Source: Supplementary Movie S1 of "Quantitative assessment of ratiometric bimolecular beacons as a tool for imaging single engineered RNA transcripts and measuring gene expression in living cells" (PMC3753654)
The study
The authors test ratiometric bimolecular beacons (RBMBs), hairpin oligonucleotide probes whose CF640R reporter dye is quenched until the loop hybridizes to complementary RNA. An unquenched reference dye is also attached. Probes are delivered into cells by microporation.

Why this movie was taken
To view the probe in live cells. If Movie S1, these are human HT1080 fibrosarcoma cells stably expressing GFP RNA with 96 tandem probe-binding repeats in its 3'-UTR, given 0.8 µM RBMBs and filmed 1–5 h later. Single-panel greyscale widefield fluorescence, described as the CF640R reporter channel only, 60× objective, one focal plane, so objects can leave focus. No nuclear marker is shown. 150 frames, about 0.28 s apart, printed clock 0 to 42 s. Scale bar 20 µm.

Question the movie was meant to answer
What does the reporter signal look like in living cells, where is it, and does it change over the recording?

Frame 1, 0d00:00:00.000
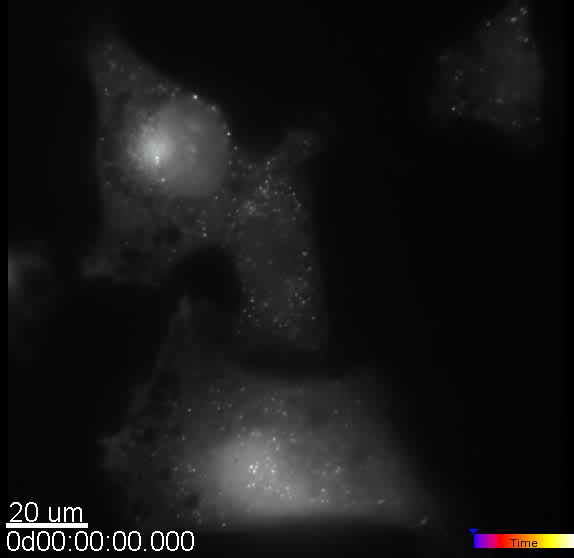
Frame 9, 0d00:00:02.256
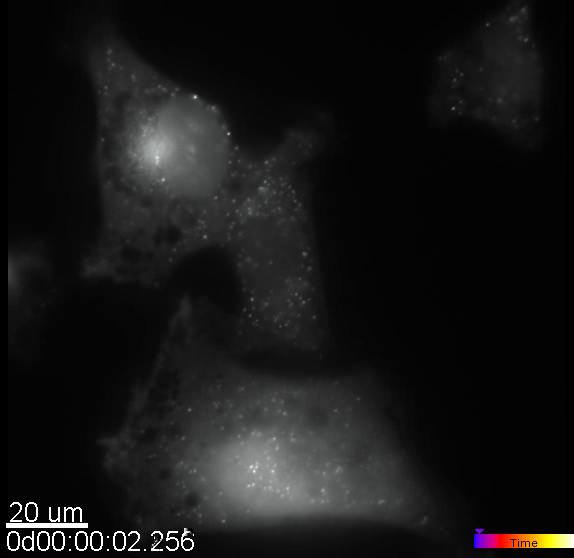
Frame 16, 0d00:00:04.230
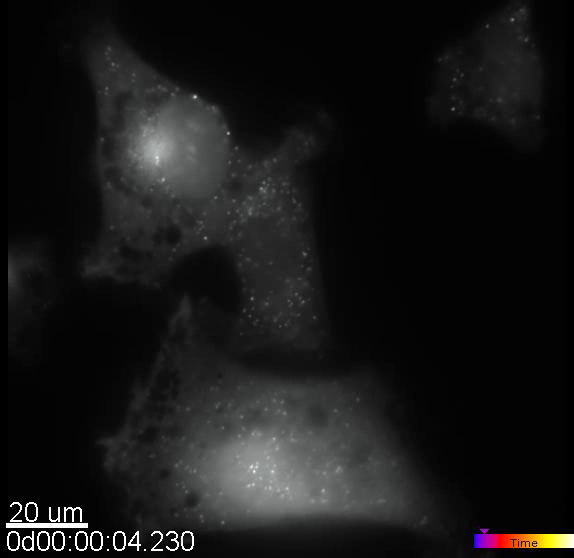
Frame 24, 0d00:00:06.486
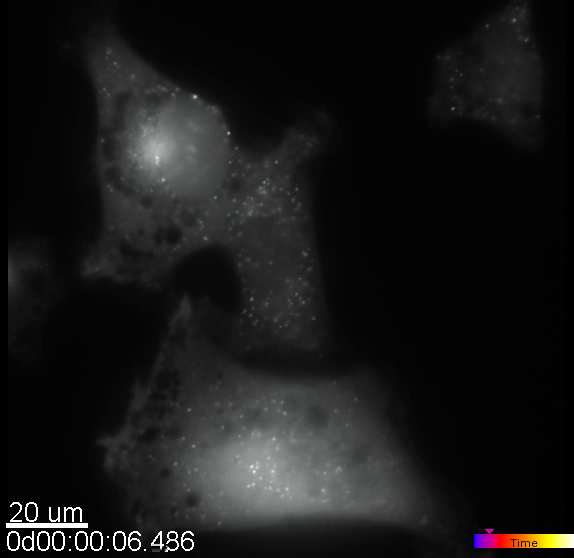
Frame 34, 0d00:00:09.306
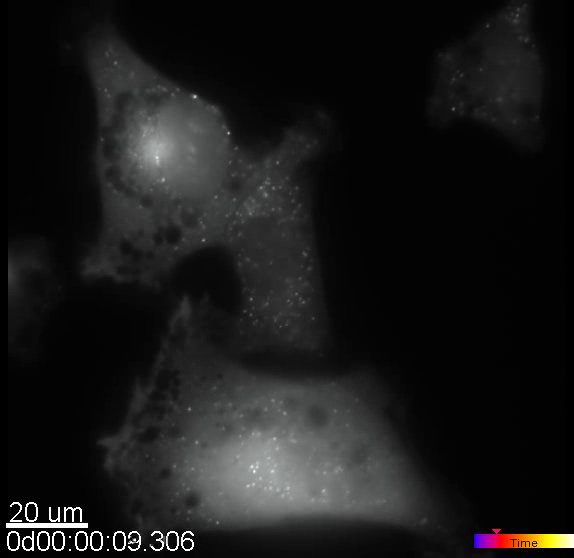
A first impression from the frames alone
Diffuse reporter glow rises quickly and unevenly within and between cells while puncta gain nothing. Seen: thin cytoplasm of the two brightest cells gains about 60-80% by about 21 s (notes). The lower cell's thick centre gains about 20%, the nuclear domain almost nothing, and puncta only fade. A uniform gain or display change would lift every region. Inference: imaging light may damage the quencher of closed probe, so glow would rise where closed probe is plentiful, and regions rich in already open probe would mainly bleach. The rise could then act as a crude map of the closed-to-open probe ratio. Alternatives are release from a store, a change in the medium around the dye, or slow entry of probe from out-of-focus volume. Release from the juxtanuclear cluster fits the timing poorly, because that cluster starts to fade only near 19 s, when the rise is already slowing.

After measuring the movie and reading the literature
Imaging light may switch on quenched probe
While cells carrying a quenched RNA probe are filmed, the thin cytoplasm of two of the five cells brightens by about 70-90% in 20 s whereas their bright nucleus-like areas hardly change; the untested but best-fitting cause is that the imaging light un-quenches probe that has not bound RNA.

The cause below is inferred: no dark gap, dose series, reference-dye channel or quencher-free probe exists in these movies.

An RBMB should be dark until it binds RNA, so its diffuse glow should stay level or bleach. Instead it climbs in at least part of all 5 cells of the main movie, strongly in 2: their thin cytoplasm rises 1.7-1.9-fold by about 20 s. In 4 of 4 cells compared, the thick or nucleus-like centre gains less, from nothing in the upper-left cell to 1.27-fold in the flat cell. Total light per cell rises 25-51% in the four cells measured. Drift, clipping and, in the three central cells, focus are excluded. No single display curve explains it: pixels of equal starting brightness gain almost nothing in one cell and about 32 levels in another.

Two statements in the finding need correction. Puncta do not merely fade: 130 stationary ones gain a median 8%, return to start near 14 s, then bleach. The cluster declines slowly from the beginning. Release from it is excluded instead by the lack of outward delay: half-rise is near 6 s almost everywhere.

The field reduces to two shared time courses, as expected if steady light un-quenches one pool while bleaching another. It also suits the biology: RBMBs are exported from the nucleus, and nuclear beacon signal is regarded as false-positive. Illumination was continuous in the sister paper's matching recordings.

Several results weaken this. The two rates are not separately identifiable, and the model assigns a convertible share near 0.6 even to the bright domain. Puncta carry some convertible signal. In the CHO-type movie 6 of 7 cells rise, but one does not, some dip first, and the only cell split into rim and centre shows the opposite order. The third movie fades, but so does its background, so it decides nothing.

Quencher damage, relief of transfer to Alexa 750 and relief of crowding would look alike; residual quenching after hybridisation leaves room for the last. Dye photophysics and vesicle release remain possible. The gain is not a calibrated map of closed to open probe.

The rise is not mentioned in the source passages, opened figures or supplement text, nor in the sister-paper passages read. Light-driven recovery of a quenched fluorophore is known. What is new is its case in a quencher-bearing RNA beacon. It is mainly a caution that closed-probe background may depend on exposure.

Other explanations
None of these was tested directly; figures overlap where noted.
(a) Relief of energy transfer to Alexa 750 or of dye-dye crowding; part of the same un-quenching class, about 20% as main cause. For: the paper reports residual quenching after hybridisation; puncta rise about 8%. Against: the largest gain is diffuse, not in puncta.
(b) Light-triggered release from vesicles, about 12%. For: known for dye-oligomer conjugates (abstract); small half-time trend in the lower cell. Against: no bursts or front, near-uniform half-time.
(c) New binding to RNA during filming, under 5%. For: CHO puncta brightness 31.0 to 34.4 and count 276 to 363 by frame 40. Against: main-movie puncta gain only about 8%, then fade; hours since delivery.
(d) Dye photophysics or local chemistry without the quencher, about 12%; cannot be excluded without a quencher-free probe.
(e) Focus, drift, codec or display, under 4%.
(f) Release from the juxtanuclear cluster, under 3%: it falls 12.7 grey levels over a small area while whole-cell light rises 25%, with no outward delay.

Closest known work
Nearest paper opened for the experiment: PMC3893274 (keyword passages): same probe and microscope, 150 frames, 42 s continuous illumination at 3.6 fps, loss of RNA spots by bleaching. Differs: no diffuse rise in the passages read.
Nearest opened for the effect: PMC13252647 (passages): GFP quenched by trypan blue brightens in cells after 590 nm light, attributed to reactive oxygen, complex break-up and endosomal escape. Differs: non-covalent complex in a polymer carrier, not a hairpin probe.
Left as new: an uneven, transient diffuse brightening of a quencher-bearing RNA beacon under ordinary imaging, in 5 of 5 HT1080-type cells and 6 of 7 CHO-type cells.
Not opened: PMC5766568 (light-induced escape of dye-oligomers); PMC2571114, PMC1995760 (donor brightening on acceptor photobleaching).
Opened in passages: PMC7702005, PMC6847002: beacon background discussed as imperfect quenching; no rise under light in what was read.

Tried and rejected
One display curve for all pixels; lateral drift and focus change; clipping; outward wave or release from the juxtanuclear cluster; uneven lamp field, because high- and low-gain zones lie side by side within a cell. File012 tried as negative control and found unclean. The first background estimate around puncta failed (NaN) in a check and was redone in a check. Ten searches surfaced no report of this for molecular beacons or Iowa Black; they cover only titles and abstracts of open papers.

